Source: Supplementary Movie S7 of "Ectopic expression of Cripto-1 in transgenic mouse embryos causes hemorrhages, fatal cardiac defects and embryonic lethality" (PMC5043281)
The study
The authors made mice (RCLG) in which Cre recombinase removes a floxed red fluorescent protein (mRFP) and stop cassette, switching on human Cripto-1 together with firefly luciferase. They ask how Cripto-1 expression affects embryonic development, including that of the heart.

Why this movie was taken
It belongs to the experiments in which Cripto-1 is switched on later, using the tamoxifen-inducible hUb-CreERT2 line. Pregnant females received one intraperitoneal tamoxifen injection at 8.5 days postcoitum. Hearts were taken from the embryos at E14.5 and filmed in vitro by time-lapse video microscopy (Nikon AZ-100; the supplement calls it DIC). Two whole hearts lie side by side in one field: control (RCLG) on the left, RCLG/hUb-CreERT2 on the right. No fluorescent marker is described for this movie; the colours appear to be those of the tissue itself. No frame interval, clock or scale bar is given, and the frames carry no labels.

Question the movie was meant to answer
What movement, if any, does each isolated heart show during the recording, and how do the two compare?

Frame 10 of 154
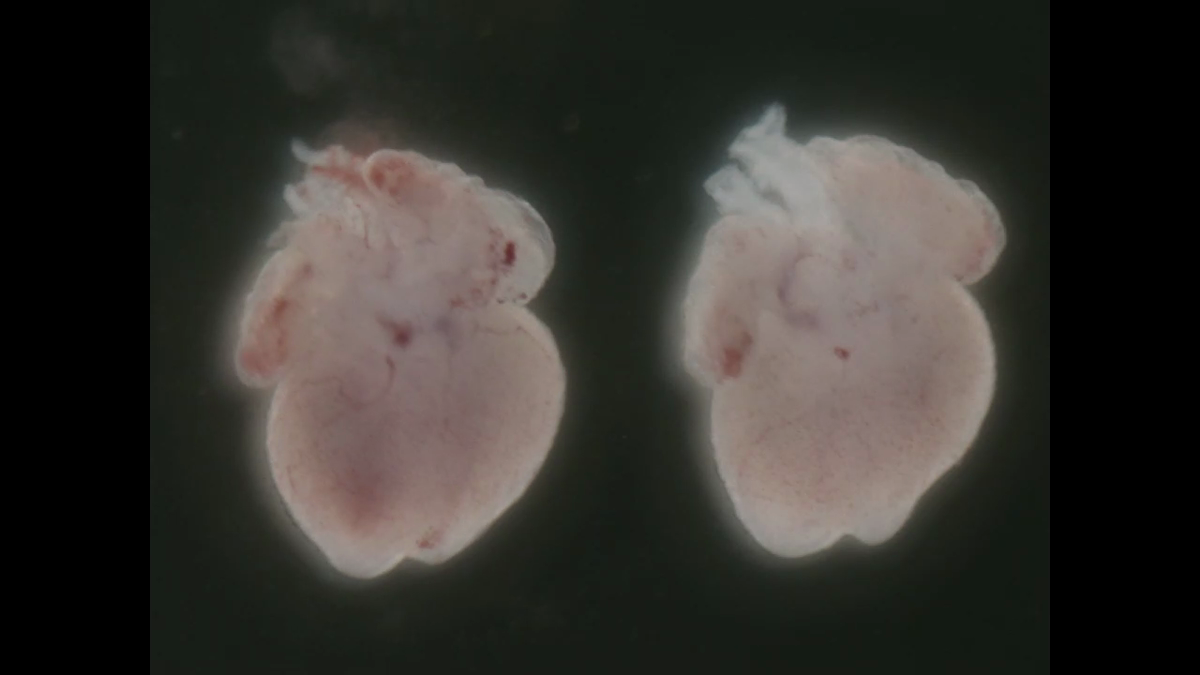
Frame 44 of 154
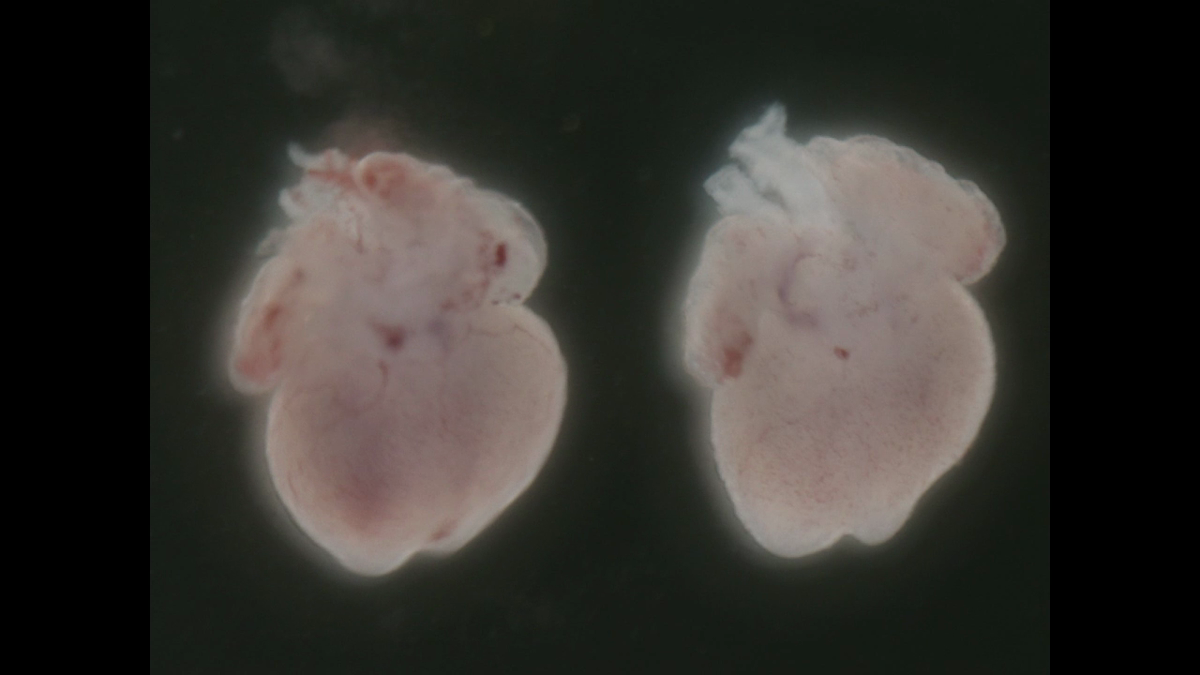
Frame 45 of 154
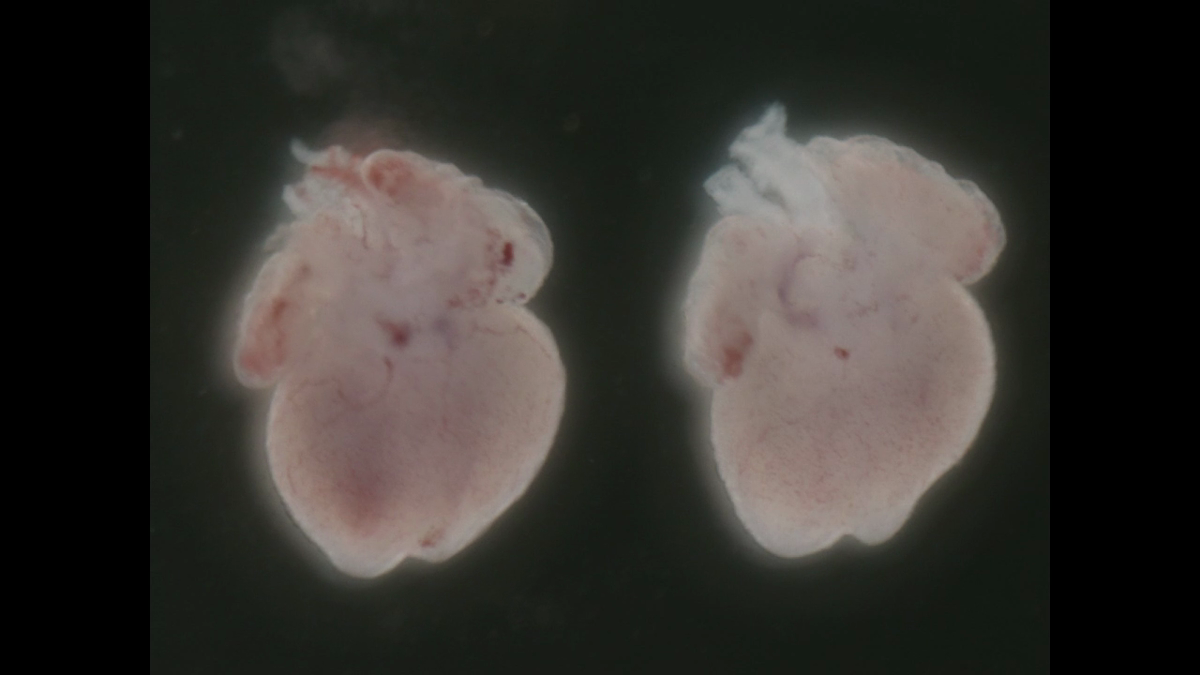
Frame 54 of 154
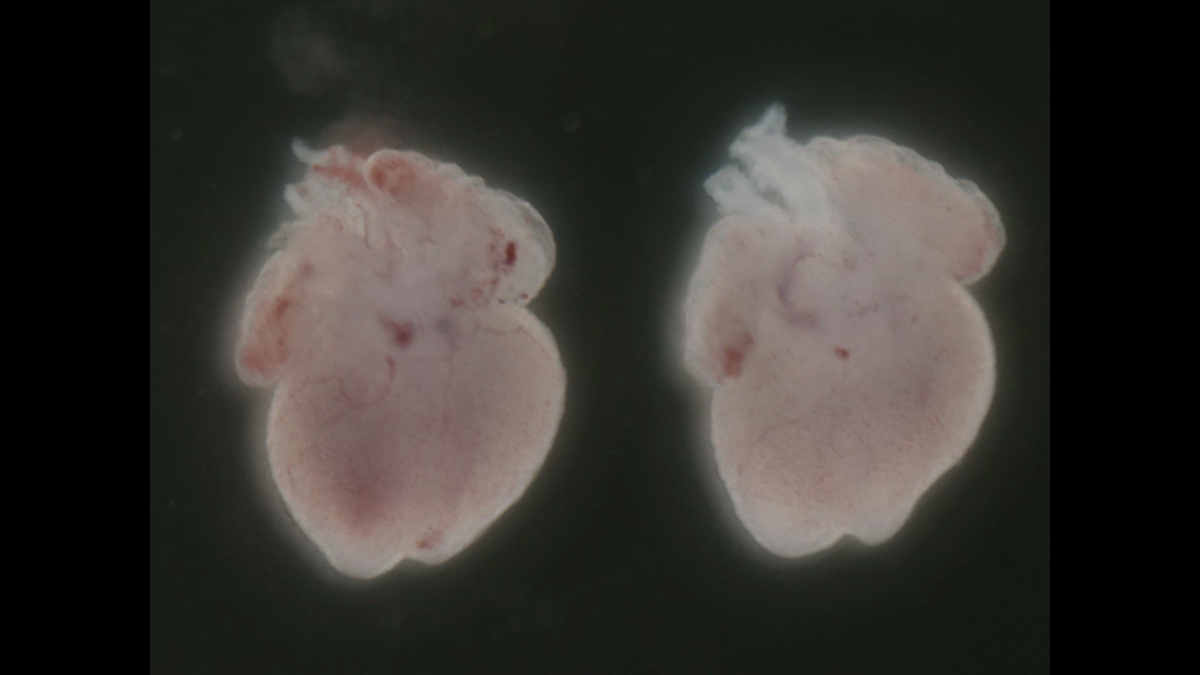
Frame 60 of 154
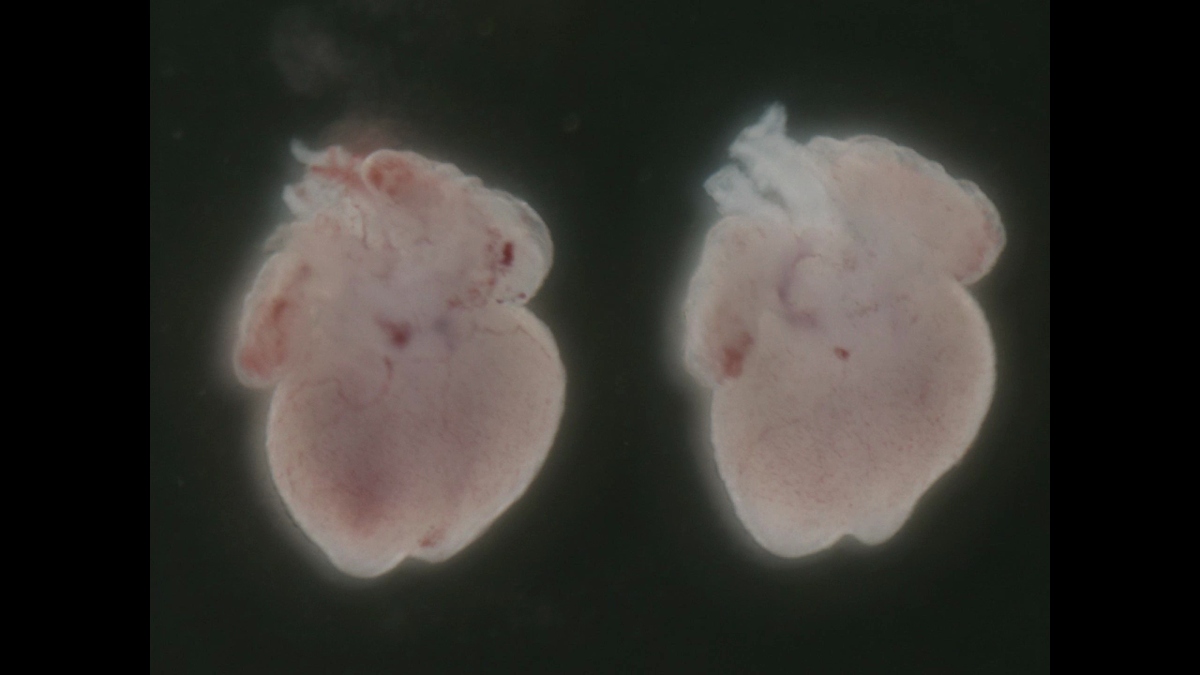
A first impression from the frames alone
The Cripto-1-induced heart is silent in every chamber, with no escape beat or local twitch across 15 control beats. Seen: the control swings 15 times, near frames 5, 14, 23, 33, 44, 59, 69, 78, 87, 96, 106, 118, 128, 140 and 151. The neighbouring heart's appendages, central blood spot, apical tips and outline show no displacement at any of them. Established: in embryonic hearts, other tissue can often take over pacing when the dominant pacemaker or conduction fails, so an isolated node or junction defect might be expected to leave an atrial twitch, a slow escape beat or local tremor. Inference: complete silence fits a tissue-wide defect (excitability, calcium release or sarcomeres) or a dying organ better than a purely local conduction fault. One heart cannot exclude dissection injury, a very long pause, or motion below the detection limit.

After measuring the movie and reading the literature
Induced heart stays still while its neighbour beats
In this film the one heart forced to make Cripto-1 shows no heartbeat in any visible chamber edge while the control beside it beats 15 times, as the paper says; but the paper's companion film, one day younger, shows an induced heart beating clearly at about half the control's rate.

What cannot be tested here comes first: this movie holds one induced heart, and no pacing, calcium, viability or replicate data were found in the passages read. The cause of its stillness is therefore untested.

The first reader said this heart is silent in every chamber while its neighbour beats. For heartbeats this holds, 0 beats in 1 of 1 induced hearts against 15 in the control, whose outline moves a median of 4.3 px. A search for any regular rhythm finds none in six of six rim regions. Injected pulses would have crossed the null at about 0.02 px at the LV rim and apex, 0.05 px at the RV rim and 0.1 px in the atria. Single atrial twitches under 0.2-0.3 px would be missed, and compression may have erased smaller motion. Nothing is locked to the control's beats.

'No displacement' is too strong. The outline drifts (median 0.62 px, maximum 2.5 px), and two stretches of left-atrial edge flicker by about 0.06 px, stopping at the atrioventricular groove. The flicker is aperiodic, goes both ways and is unrelated between stretches. Eleven of twelve simulated re-encodings fell short of it, but one approached its coherence at the tip, and beating hearts also have noisier atrial than ventricular rims between beats. I read it as passive wobble of a thin wall plus compression; weak tremor is open but unlikely.

The reader's inference, that total silence favours a tissue-wide defect or a dying organ over a local conduction fault, is reasonable but only partly supported. The paper reports poorly assembled myofibrils and lower contraction genes. But atria lacking NCX1 are quiescent and can still be paced, so silence does not prove that muscle cannot contract.

The companion movies cut both ways. Four of four EIIa-Cre mutants are still. The only other hUb-CreERT2 movie, S6 at E13.5, speaks against: its captioned mutant beats 27 times, at about half the control's rate, with similar median excursion but a lower 90th percentile. The paper calls both E13.5 and E14.5 beats 'barely detectable'; for S6 the pixels disagree. Slowing before arrest, or variation between embryos, would look the same.

The core finding is already the paper's stated result, and non-contracting isolated mutant embryonic hearts are known elsewhere. What remains is a detection limit for each rim region and the S6 mismatch.

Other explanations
Overlapping, so the figures are rough.
1. Dissection injury, cooling or death before filming (about 0.25). For: single heart, pale, no viability stain or pacing, and the other filmed induced heart beats. Against: the control in the same bath beats, and 4 of 4 EIIa-Cre mutants are still. Untested.
2. Absent pacemaker with muscle that could still contract (about 0.1). For: atrial NCX1 knockout gives quiescent atria that can be paced (PMC3836769); NCX1 is reported reduced here. Against: those adult hearts kept a junctional escape rhythm, and no ventricular motion is seen here. Untested.
3. Very slow rhythm with a pause longer than the movie (about 0.07). For: the S6 induced heart is slow, median 13 frames per beat. Against: no beat in 154 frames. Frame interval unknown.
4. Local atrial tremor below sight (about 0.1). For: coherent, anatomically bounded left-atrial fluctuations with reversals; 8 of 8 simulations in a check gave sd 0.026 px or less and coherence 0.22 or less in both left-atrial stretches. Against: 1 of 4 simulations in a check (H.264 with drift) reached sd 0.033 px and coherence 0.43 at the tip; beating hearts also have noisier atrial than ventricular rims between beats; no period; a thin wall in moving fluid would do the same. Right-atrial jitter is matched by simulated codec noise and is not evidence.
5. Movie too compressed to show beats: rejected for anything near control size.

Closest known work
Nearest: PMC5043281, the source (opened in passages, Figs 3 and 5): same movie, same conclusion of barely detectable or absent beating. Left as new: only a measured detection limit for each rim region, and the mismatch between its words and S6.
PMC4182046 (opened in passages): Erbb2 mutants; 9 of 21 homozygous E12.5 hearts had distended atria and did not contract, and some others had ventricles contracting with atria still or rarely twitching slightly. Same: non-contracting isolated mutant embryonic hearts. Differs: gene and age, with optical mapping.
PMC3836769 (opened in passages): atrial-specific NCX1 knockout; quiescent atria that can be paced, with junctional escape rhythm. Differs: adult, atrial only, ventricles beat.
PMC10202634 (opened in passages): cardiac QKI loss, lethal from E14.5; sarcomere disruption in adult knockouts. Fetal beating not described in the passages read.
PMC5059139 (not opened, abstract only): asynchronous calcium oscillations before beating at E7.75.

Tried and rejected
Phase correlation by region was too coarse to see rim motion. The left-atrial fluctuation was tested as a slow rhythm (no period), as recoil from control beats (not locked; nominal correlation of about -0.2), and as codec noise by re-encoding synthetic still and drifting hearts (12 runs): not fully reproduced, not excluded. A moving speck explains the bright line beside the left atrium in the variance map. The curved streak across the ventricle in that map was not explained; the window around it moves 0.12 px or less. Sensitivity was measured by injecting pulses after decoding, so loss during encoding is not covered. Only rims were searched for rhythm; the interior was covered by phase correlation and beat-difference maps. S1 could not be opened.

